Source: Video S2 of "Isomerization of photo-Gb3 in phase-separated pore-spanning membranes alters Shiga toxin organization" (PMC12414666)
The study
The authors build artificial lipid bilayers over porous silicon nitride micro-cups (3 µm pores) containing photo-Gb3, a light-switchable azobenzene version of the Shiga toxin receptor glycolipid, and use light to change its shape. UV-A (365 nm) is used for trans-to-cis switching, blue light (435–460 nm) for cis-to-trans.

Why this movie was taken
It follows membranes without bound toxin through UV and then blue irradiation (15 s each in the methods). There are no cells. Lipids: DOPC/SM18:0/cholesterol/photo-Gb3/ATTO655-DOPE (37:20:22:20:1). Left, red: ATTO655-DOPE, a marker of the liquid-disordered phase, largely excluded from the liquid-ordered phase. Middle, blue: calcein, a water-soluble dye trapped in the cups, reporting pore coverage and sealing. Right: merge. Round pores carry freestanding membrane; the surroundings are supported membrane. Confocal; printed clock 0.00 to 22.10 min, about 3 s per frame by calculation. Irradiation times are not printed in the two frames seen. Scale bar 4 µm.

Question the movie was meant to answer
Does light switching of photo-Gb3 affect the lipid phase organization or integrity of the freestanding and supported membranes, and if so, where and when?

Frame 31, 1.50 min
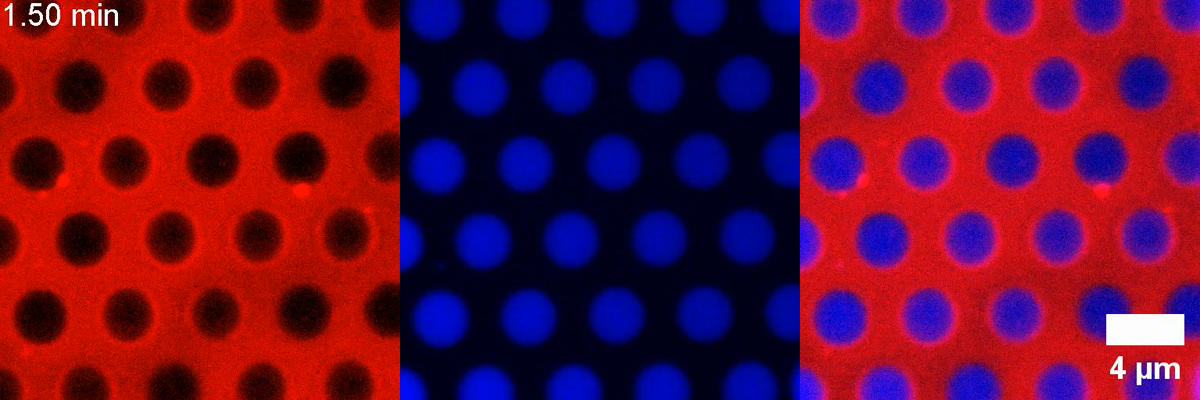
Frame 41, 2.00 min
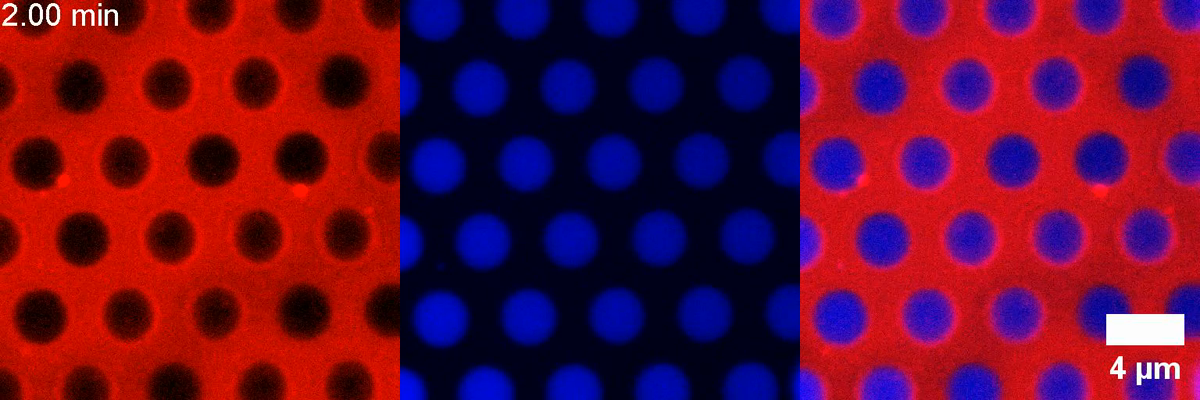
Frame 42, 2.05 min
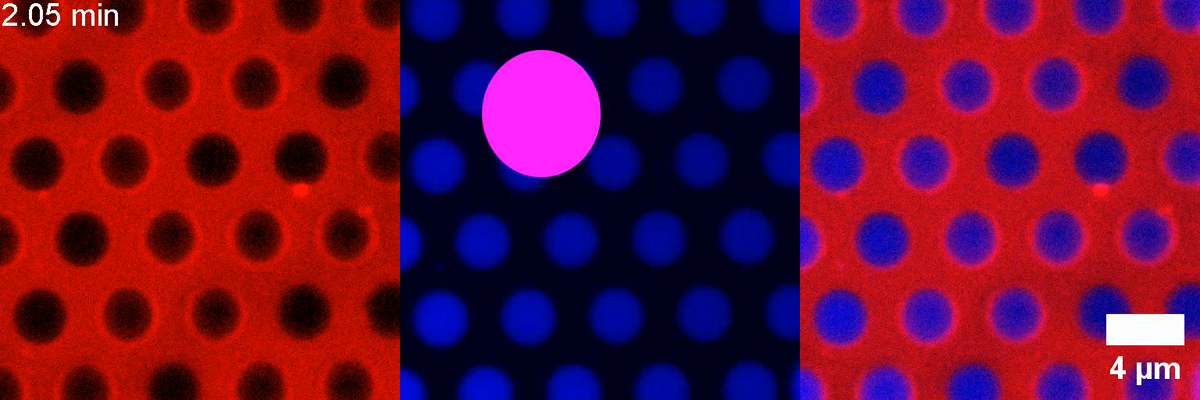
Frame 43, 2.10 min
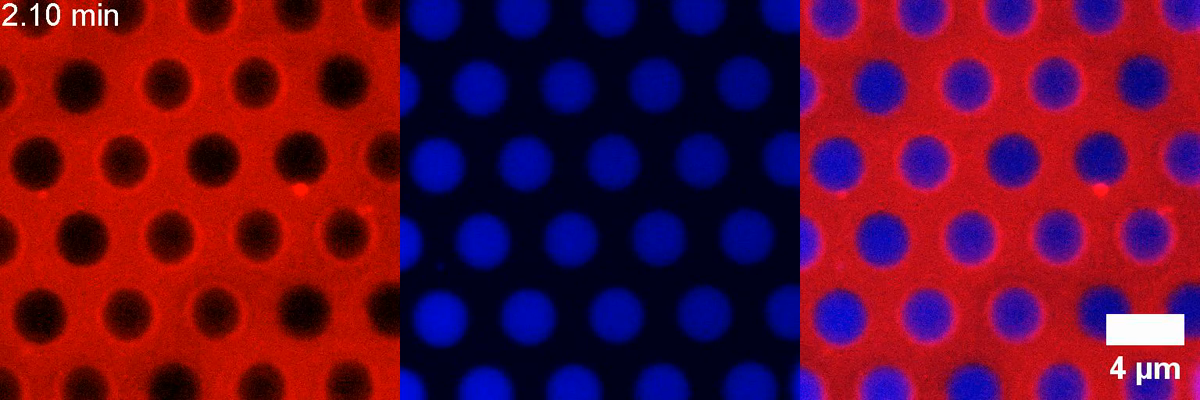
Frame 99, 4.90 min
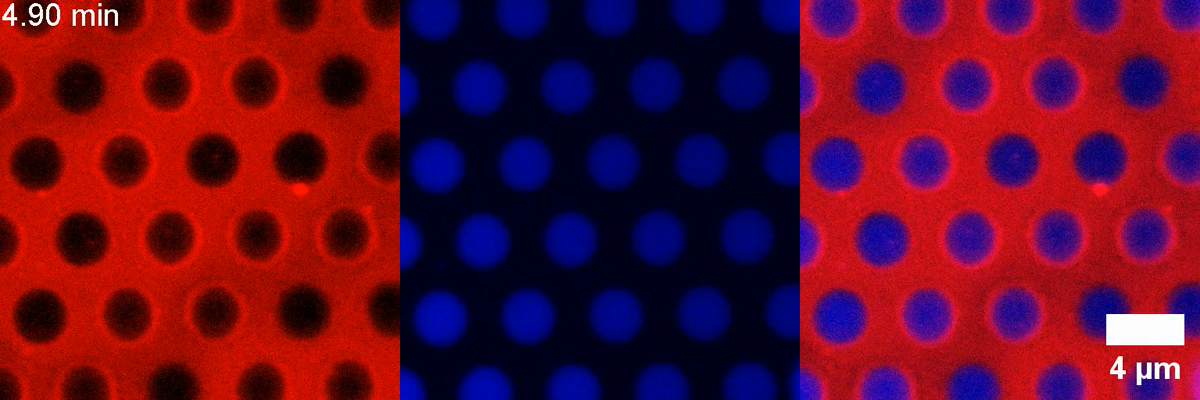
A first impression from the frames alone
The Ld domain burst after UV is transient although nothing marks the end of the stimulus. Seen: ATTO655-DOPE-rich spots appear from about 2.25 min, merge, and are mostly gone by 4.90 min, more than seven minutes before the blue marker. At least one merged spot ends up open to the pore edge. Established: cis azobenzene lipids can be long-lived in the dark, so photo-Gb3 need not have switched back. Inference: the pore adapts. Newly rejected Ld lipid coalesces and drains into the Ld-rich supported bilayer, which acts as a reservoir, leaving a pore membrane of new composition. A closed vesicle could not relax in this way. Partial back-switching by the calcein-excitation light is the main rival.

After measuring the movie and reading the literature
UV-made lipid spots fade before blue light
A UV flash makes small fluid spots in about half of the pore-spanning membranes; most fade within minutes and a few last until a blue flash, as the authors already counted and explained.

After UV, patches rich in the disordered-phase dye appear in freestanding membranes and fade long before blue light. The burst is real in 9 of 16 whole pores, against 0 of 20 in the control without photo-Gb3. In 8 of those 9 at least half of the rise is gone by frames 111-240. Supported membrane measured alike stays flat. 'Most pores' should read 'about half', and a residue persists in a few pores to the blue flash. The movie with bound STxB repeats the burst (13 of 16 pores), but the decay is less complete by my measure, halved in 4 of 10 pores.

The cause of the decay is untested. No movie omits the 488 nm laser, isolates pores or uses closed vesicles, so drainage into the supported bilayer and partial back-switching by imaging light cannot be separated.

I tested the fate of spots in 8 pores. Brightness of interior detections falls with time in 4 of 7 pores with enough points, as gradual exchange or back-switching predicts; two others lose the spot at the edge without earlier decline, as drainage predicts. Of 47 edge visits, 32 were followed by an interior detection, and one montage shows these returns directly, so touching the edge is not usually the end. One measurement points the other way: the last detection is at the edge in 6 of 7 pores. The detector also fires after blue, when spots should be absent, so that test is unreliable and the visit counts are only approximate. Both routes remain possible.

Other points cut against simple accounts. Laser reversal leaves a residue until blue. Texture rises slightly before UV but not for most of the 10 min after blue under the same scanning, and the measure drifts somewhat in the control, so these small changes should not be leaned on.

The source paper already contains the finding. Its text gives lakes in about 50, 30 and 20% of pores at 1, 5 and 10 min, and says they equilibrate with the disordered phase on the supported membrane. Figure 2C plots the lake count, citing this movie, and Figure S6 the STxB case. The remaining figures do not change this. Photo-ceramide lakes were earlier reported to move toward the disordered phase or coalesce.

What is left is how individual lakes end, which I did not find scored in print and could not settle here. Observation confirmed and narrowed; explanation plausible, unproven and the authors' own; low interest.

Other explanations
(1) Partial back-switching by the 488 nm calcein laser (Methods), about 35% as main cause. For: constant 488 nm scanning, in-place decline in 4/7 pores, return to a level not different from pre-UV (frames 100-241 vs 21-41, p=0.46). Against: a residue lasts to the blue flash; and although texture rises before UV (higher in 14/16 pores), the same scanning produces no such rise for most of the 10 min after blue, so a simple photostationary account does not fit. Untestable here.
(2) Dark thermal relaxation, about 5%: cis azobenzene lipids are usually long-lived (established knowledge) and the residue lasts to blue.
(3) Bleaching or focus change, below 5%: supported signal falls only about 2% over frames 43-99 and supported-patch noise is flat.
(4) Spots hidden by rim glare: can explain gaps and some edge 'last detections', not the falling interior-only brightness.

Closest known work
Nearest: PMC12414666 itself (opened): same movie, same transience, same reservoir explanation. Left over: how individual lakes end.
PMC6386522 (opened at passages): photo-ceramides in supported bilayers; UV makes Ld lakes that 'laterally diffused toward the Ld phase or coalesced into larger lakes', reversed by blue. Same: lakes, coalescence, relaxation toward Ld phase. Differs: ceramide, AFM, no pores.
PMC7115998 (opened at passages): PhoDAG-1 in freestanding bilayers; Ld domains after 365 nm, growth by merger, shrinkage without pinching off after trans switching. Differs: no supported Ld reservoir.
PMC8998648 (opened at passages): photolipids in planar bilayers; the passage concerns domain interaction energies and a torus reservoir setting tension; no matching lake decay in it.
PMC3565373 (abstract only): theory of phase separation between pore-spanning and adhering parts.

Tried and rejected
Last-position test for rim fusion: 6/7 at the edge, but rejected because the detector also fires after blue (3-17 of 56 frames in seven pores, 56/56 in one). The same weakness lowers trust in 47 edge visits and 32 returns, though returns in pore (162,213) are visible in the montage. Stripe noise: no usable change. Mean pore brightness: confounded by the UV step in supported intensity. Raw residual sd in mmc4: confounded by bleaching, replaced by a noise ratio. The ratio itself drifts in the control (to 1.21 after blue; 3 of 20 control pores pass a 3-SE test), so the small pre-UV rise and plateau are weak evidence.

